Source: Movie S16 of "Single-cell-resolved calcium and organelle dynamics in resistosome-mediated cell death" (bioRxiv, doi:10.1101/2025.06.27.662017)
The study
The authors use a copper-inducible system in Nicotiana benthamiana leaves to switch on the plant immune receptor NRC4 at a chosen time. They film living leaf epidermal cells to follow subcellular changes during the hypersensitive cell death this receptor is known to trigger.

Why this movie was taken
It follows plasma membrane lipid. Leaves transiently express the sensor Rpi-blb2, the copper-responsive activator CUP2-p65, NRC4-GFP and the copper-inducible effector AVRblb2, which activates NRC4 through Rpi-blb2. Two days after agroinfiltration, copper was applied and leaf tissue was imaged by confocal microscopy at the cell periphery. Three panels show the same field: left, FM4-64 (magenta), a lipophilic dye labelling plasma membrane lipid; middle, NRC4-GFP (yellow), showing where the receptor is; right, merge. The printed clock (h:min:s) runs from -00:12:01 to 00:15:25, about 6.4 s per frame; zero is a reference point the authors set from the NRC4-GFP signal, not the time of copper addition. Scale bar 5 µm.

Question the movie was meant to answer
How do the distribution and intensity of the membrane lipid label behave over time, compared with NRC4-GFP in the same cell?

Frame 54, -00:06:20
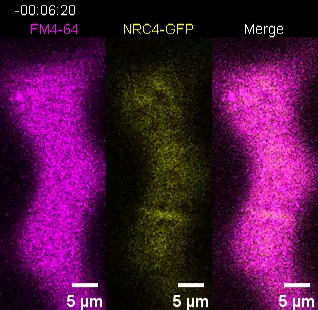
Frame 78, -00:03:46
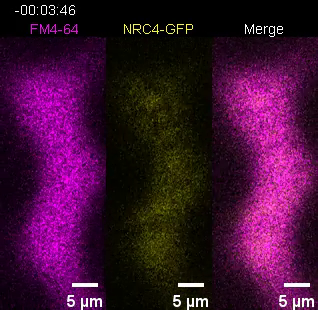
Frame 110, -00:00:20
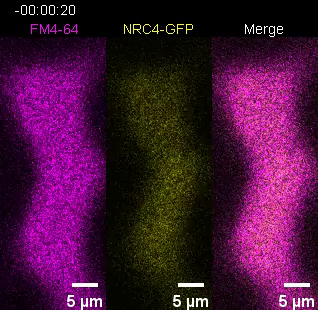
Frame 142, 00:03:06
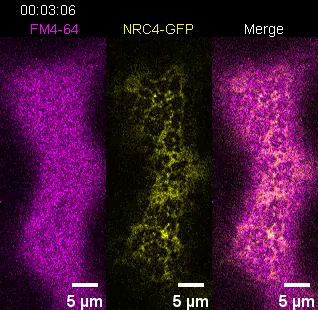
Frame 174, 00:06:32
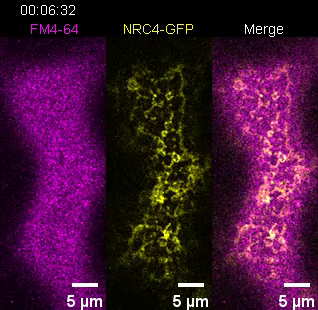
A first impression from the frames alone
NRC4 condenses in two steps: puncta and thin straight filaments come first, then a different polygonal mesh replaces them. Seen: stationary puncta from about 00:12, thin straight NRC4 filaments by about 00:40, then within about half a minute (02:00-02:34) an open mesh. The filament crossing the upper lobe is gone as the mesh appears, so the mesh does not simply grow from all of the first pattern. Established: activated NRC helpers form membrane puncta; a filament stage followed by a network is not in the background. Inference: NRC4 may first decorate a pre-existing linear scaffold (ER tubule, microtubule or actin bundle) and be released when that scaffold collapses, for example during a calcium rise. Thin cytosolic strands trapped against the membrane could look the same.

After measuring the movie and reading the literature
Immune receptor lines precede a mesh
In three of three dying leaf cells that formed a mesh, an activated immune receptor first gathered into dots and thin lines and only later opened into a mesh of round gaps; in one of the three most of the measured lines vanished, while in the other two they mostly stayed.

Three tests are missing or went against the finding, so they come first. S16 has no microtubule label, so its lines cannot be assigned directly. Nothing tests what opens the gaps. And the loss of lines that the first reader stressed did not repeat: in the two other cells that formed a mesh, bright NRC4 on former microtubule tracks mostly stayed.

The order itself is there. In S16 fine NRC4 contrast rises at frames 113-125, holds to about 131, then climbs. Three of six chosen lines exceed the 99th percentile of random lines and a fourth the 95th, with nothing matching in FM4-64. From frame 132 round gaps open and double in diameter. Of the four clearest lines three vanish and one fades and partly returns; a fifth, weaker line becomes a mesh strand. Most dots also lie on mesh strands. Replacement is real for some lines and incomplete overall.

Lines appear in four of five other movies, lines and then mesh in two, S12 and S13. Gaps grow in all three mesh cells. They open at different times across the cell in S16 and S12 but together in S13.

What are the lines? In both cells with a microtubule label NRC4 gathers on former microtubule tracks, after the label has faded. In S12 the match nearly disappears and returns with the label still gone, so bleed-through is not the cause. The scaffold half of the first reader's idea is supported. Release by scaffold collapse is not: the label goes before the lines come. Cytosolic mRFP on the S4 lines carries 7-14% of the NRC4 contrast, against about half on ordinary cytoplasmic strands. The test is imperfect, since few NRC4-picked strands reach significance in mRFP, and NRC4 and mRFP keep a weak cell-wide correlation. Displaced cytosol remains a live rival for the mesh.

The preprint reports the puncta, the filaments and their place on former microtubules (Fig. S9). It prints NRC4 meshes in Figs 5C and 6D, describes SOBIR1 becoming reticulate, and draws membrane gaps in Fig. S15. It does not state the line-then-mesh order or gap growth for NRC4, and its statement that filaments stay until collapse does not fit most S16 lines. The nearest other paper opened, PMC9975940, describes NRC2 puncta only.

What is left is small: the ordering and gap growth in three cells, and line loss in one. Filming NRC4 with SOBIR1, cytosolic RFP, a microtubule label and a tonoplast label at 1-2 s per frame would separate membrane-protein exclusion from cytosol displacement.

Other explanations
Thin cytosolic strands: lines in S4 have NRC4 contrast 0.64-1.19 but mRFP contrast 0.045-0.164 (ratio 0.07-0.14; strand control picked in NRC4 0.52); mRFP significant on 0 of 4, 1 of 9 and 2 of 9 lines. Limits: the detector finds mRFP on 10 of 13 strands picked in mRFP but only 1 of 11 picked in NRC4, so the contrast ratio is the better evidence; and over the whole cell NRC4 and mRFP still correlate 0.17-0.32. 0.08 for the lines. For the mesh not excluded: S4 also gains small gaps (74, 0.85 um, 14%), and vacuole or vesicles displacing a thin cytosol layer would fit; 0.35.
Lines turning continuously into mesh strands: fits F2, S12 and S13; fails for F1, F4, F5; 0.4 as the main account over the three cells.
Focus change: shift in mean intensity at onset of S16, but the order repeats in S12 and S13; 0.05.
ER tubules: S14 has ER breaking into dots and no lines; one cell; 0.05.
Actin bundles: Fig. 5A prints an NRC4 line present at 1.5-6 min after LifeAct bundles have gone, with another course; S11 movie not opened; 0.07.

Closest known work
Nearest: the source preprint 10.1101/2025.06.27.662017 (opened). Same: puncta, filaments, former-microtubule location, SOBIR1 reticulation, printed NRC4 meshes. Left as new: the ordering and measured growth of gaps in NRC4 (3 of 3 mesh cells), and loss of lines in one cell.
Nearest other paper: PMC9975940 (opened, passages): activated NRC2 forms puncta across the plasma membrane; no filament or mesh in the passages found.
PMC10410763 (opened, passages): NRG1.1 puncta at the plasma membrane; cites NRC4 puncta at the extrahaustorial and plasma membranes; no filament or mesh found.
PMC12310787 (abstract only): metacaspase 5 on microtubules in hypersensitive response; different protein.
PMC8632924 (abstract only): microtubule-membrane sensing in grapevine defence.
Duggan 2021 on NRC4 localisation did not come up; known only as cited.

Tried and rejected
General loss of lines: rejected, 0 of 2 other mesh cells. Sweep across the cell as a general feature: rejected, absent in S13. Protection of tracks in particular: not supported, off-track bright NRC4 is spared equally. Full replacement: rejected. MAP4 bleed-through: rejected by timing in S12. F3b fails the random-line null and was not used for fate. First ridge script failed on a library argument. Gap count in S3 gave a mask of only 749 px and at most 6 gaps, so it is uninformative there. Gap detector also finds 16-26 gaps, 2-3% of area, in S12 before onset (cytosol streaming), so low counts are not evidence. S15 and S11 movies not opened (limit of five); figures viewed instead.

